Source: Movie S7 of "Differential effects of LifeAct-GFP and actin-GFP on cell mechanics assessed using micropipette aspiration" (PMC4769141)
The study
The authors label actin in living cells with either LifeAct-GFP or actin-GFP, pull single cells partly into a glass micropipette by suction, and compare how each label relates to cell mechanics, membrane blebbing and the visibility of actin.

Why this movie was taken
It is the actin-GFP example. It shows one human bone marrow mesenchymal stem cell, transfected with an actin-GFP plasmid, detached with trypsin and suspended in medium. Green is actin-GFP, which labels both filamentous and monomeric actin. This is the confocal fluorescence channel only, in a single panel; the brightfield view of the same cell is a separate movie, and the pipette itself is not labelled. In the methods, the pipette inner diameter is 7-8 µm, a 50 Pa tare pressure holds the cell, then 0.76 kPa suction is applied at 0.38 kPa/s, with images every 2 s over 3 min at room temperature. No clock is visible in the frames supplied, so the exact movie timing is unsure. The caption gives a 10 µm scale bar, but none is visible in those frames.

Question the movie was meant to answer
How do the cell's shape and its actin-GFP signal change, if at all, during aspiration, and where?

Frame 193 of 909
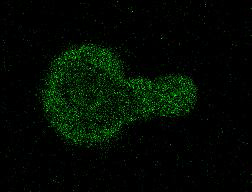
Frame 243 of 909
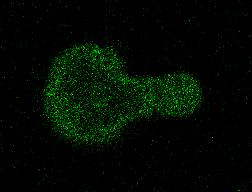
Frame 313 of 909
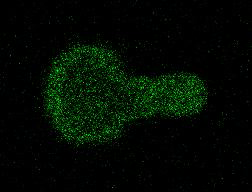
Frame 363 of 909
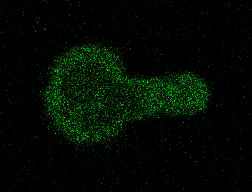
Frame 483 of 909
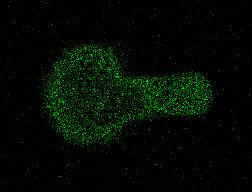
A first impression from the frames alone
A lasting transverse actin-GFP band with a dimmer line ahead of it marks a probable retained cortex, despite a reporter that includes monomer. Seen: a stronger band recurs across the tongue at the front of the dim base, clearest in frames 243, 439, 483, 619 and 877, often with a weaker strip ahead and a slight waist. It recurs at a similar place through independent noise and barely moves after the early phase. Inference: cortex left behind by the membrane would remain as such a band. It would be unusual for a cortex stripped of its membrane to last more than two minutes, because in freely blebbing cells abandoned cortex is generally disassembled. Here pressure and packed organelles may hold it in place, or it may be turning over. The dim strip could be only the thinner neck in the optical section.

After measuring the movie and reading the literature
Possible old actin cortex lingering behind one bleb
In the one actin-GFP stem cell filmed, a faint actin band stays inside the sucked-in part for almost three minutes, near the edge of the organelle-filled zone; it is probably, but not certainly, the old actin shell left behind by the membrane.

Suction pulled this stem cell's membrane into a clear bleb ahead of a granule-packed plug (brightfield). The first reader saw an actin-GFP band where the two meet and read it as abandoned cortex. The deciding tests (a membrane marker, an inert cytosolic reference, bleaching) do not exist for this cell, so identity and turnover remain untested.

The band itself is real, in one cell of one. The movie contains 92 independent images. Choosing positions on half of them and measuring on the other half, the band exceeds the strip ahead of it in 7 of 7 time groups, by 7 to 15 grey levels. It is present by about frame 41 and creeps forward from x=144 to x=158, so it is not stationary. But it is hardly brighter than the bleb's own cytosol until late (0.6±1.3 at images 14-24, 7.0±1.8 at the end), and the top third of the tongue lacks contrast until image ~60. Some of the 'line' is a dim strip at a true waist.

What is it? Overlays place it near the front of the granular plug, its brightness resembles the body's rim, and it is present close to detachment. That favours left-behind cortex, at about 55%. Two results count against a stronger claim. My numerical test of co-movement with the granule front failed (r = -0.24), though the front detector is crude. And the LifeAct movies do not agree with each other: only in S3, 1 of 3, does the original cortex stay as a clean arc, followed for ~110 s while fading by half without net bleaching. In S4 the original cortex dropped from 116 to ~40 within about 30 s, and a new line formed further forward. S5 keeps an irregular mass. Organelle-free cytosol plus a narrow neck (~30%) and a re-formed interface (~15%) remain open.

The paper describes detachment followed by a new cortex, and Fig. 2 shows similar internal lines, but its full text never follows the old cortex. The nearest paper I opened, PMC3439462, already reports GFP-actin cells whose cortex appeared to remain intact while a bleb advanced beyond it; PMC4769095 marks initial and new cortex separately. In freely blebbing Dictyostelium the actin scar dissolves (PMC6375592), which supports the reader's contrast. What is left is a single, unquantified-in-print case of persistence. Pressure or packed organelles holding it in place is speculation.

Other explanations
1) Cytosol geometry, no cortex (~30%): GFP-actin fills organelle-free cytosol (bleb ~59, base ~35), and a narrowed neck dims the strip. For: band barely above plateau for much of the movie, real waist, top third lacks contrast. Against: late excess of 7.0±1.8 overall, 12.4±2.9 mid and 13.3±2.5 bottom. A cytosolic reference would decide; none exists.
2) New or re-formed actin interface rather than the original cortex (~15%): S4 is a direct example, its x~187 line appearing at 180-183 only after the original arc had weakened, then peaking near 62 and fading to 24-29. S7's rising contrast also fits. Against: in S7 a peak exists from about image 3, near detachment. Bleaching would decide.
3) Optical shading: a stationary brightfield ring at x~161, y~92 predates the cell. Same-column fluorescence away from it is equally dim at images 14-34 (50.7 against 50.1; 49.7 against 48.9), but the spot is 3-6 levels dimmer later, so it may add slightly. It cannot make a moving band.
4) Noise or compression: rejected by split halves (7 of 7 groups).
5) Pipette-mouth artefact: mouth fixed at x~127, band 16-31 px inside and moving.

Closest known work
Nearest: PMC3439462 (passages opened). GFP-actin chondrocytes under aspiration; in some cells the cortex in the pipette 'appeared to remain intact' while a membrane bleb advanced beyond it. Same assay, reporter type and event; it reports leading-edge intensity, and no old-cortex lifetime was found in those passages. Left as new: persistence for minutes in one hMSC, and its slow forward creep.
PMC4769095 (passages opened): LifeAct chondrocytes; Fig. 5C legend marks 'initial F-actin cortex' and new cortex with separate arrows; measures reformation, not old-cortex decay, in passages read. Figure itself not seen.
PMC4255193 (passages opened): same lab, hMSC; membrane moves ahead of the cortex, new cortex forms; FRAP mobile fraction ~50% in cells held only by tare pressure. Old-cortex fate not given in passages read.
PMC6375592 (passages opened): Dictyostelium actin scar disassembles as the new cortex forms; here the structure vanishes.
PMC12699424 (abstract): old cortex 'completely degraded'.

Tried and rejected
Noise (split halves); pipette-mouth artefact; repeated frames inflating significance (reduced to 92 unique images); bleaching as the cause of S3 arc fading (total rises 11.8 to 13.7); optical ring as sole cause.
Withdrawn from my first version: that 3 of 3 LifeAct cells keep the original cortex, and that the S4 line at x~187 is that cortex. A check shows it formed later. Also withdrawn: close quantitative agreement of band and granule front (r = -0.24).
The S3 tracker jumped to another arc after image ~66; later values not used. In S4 a weak remnant at x~170 stays at ~40 and gives no lifetime.

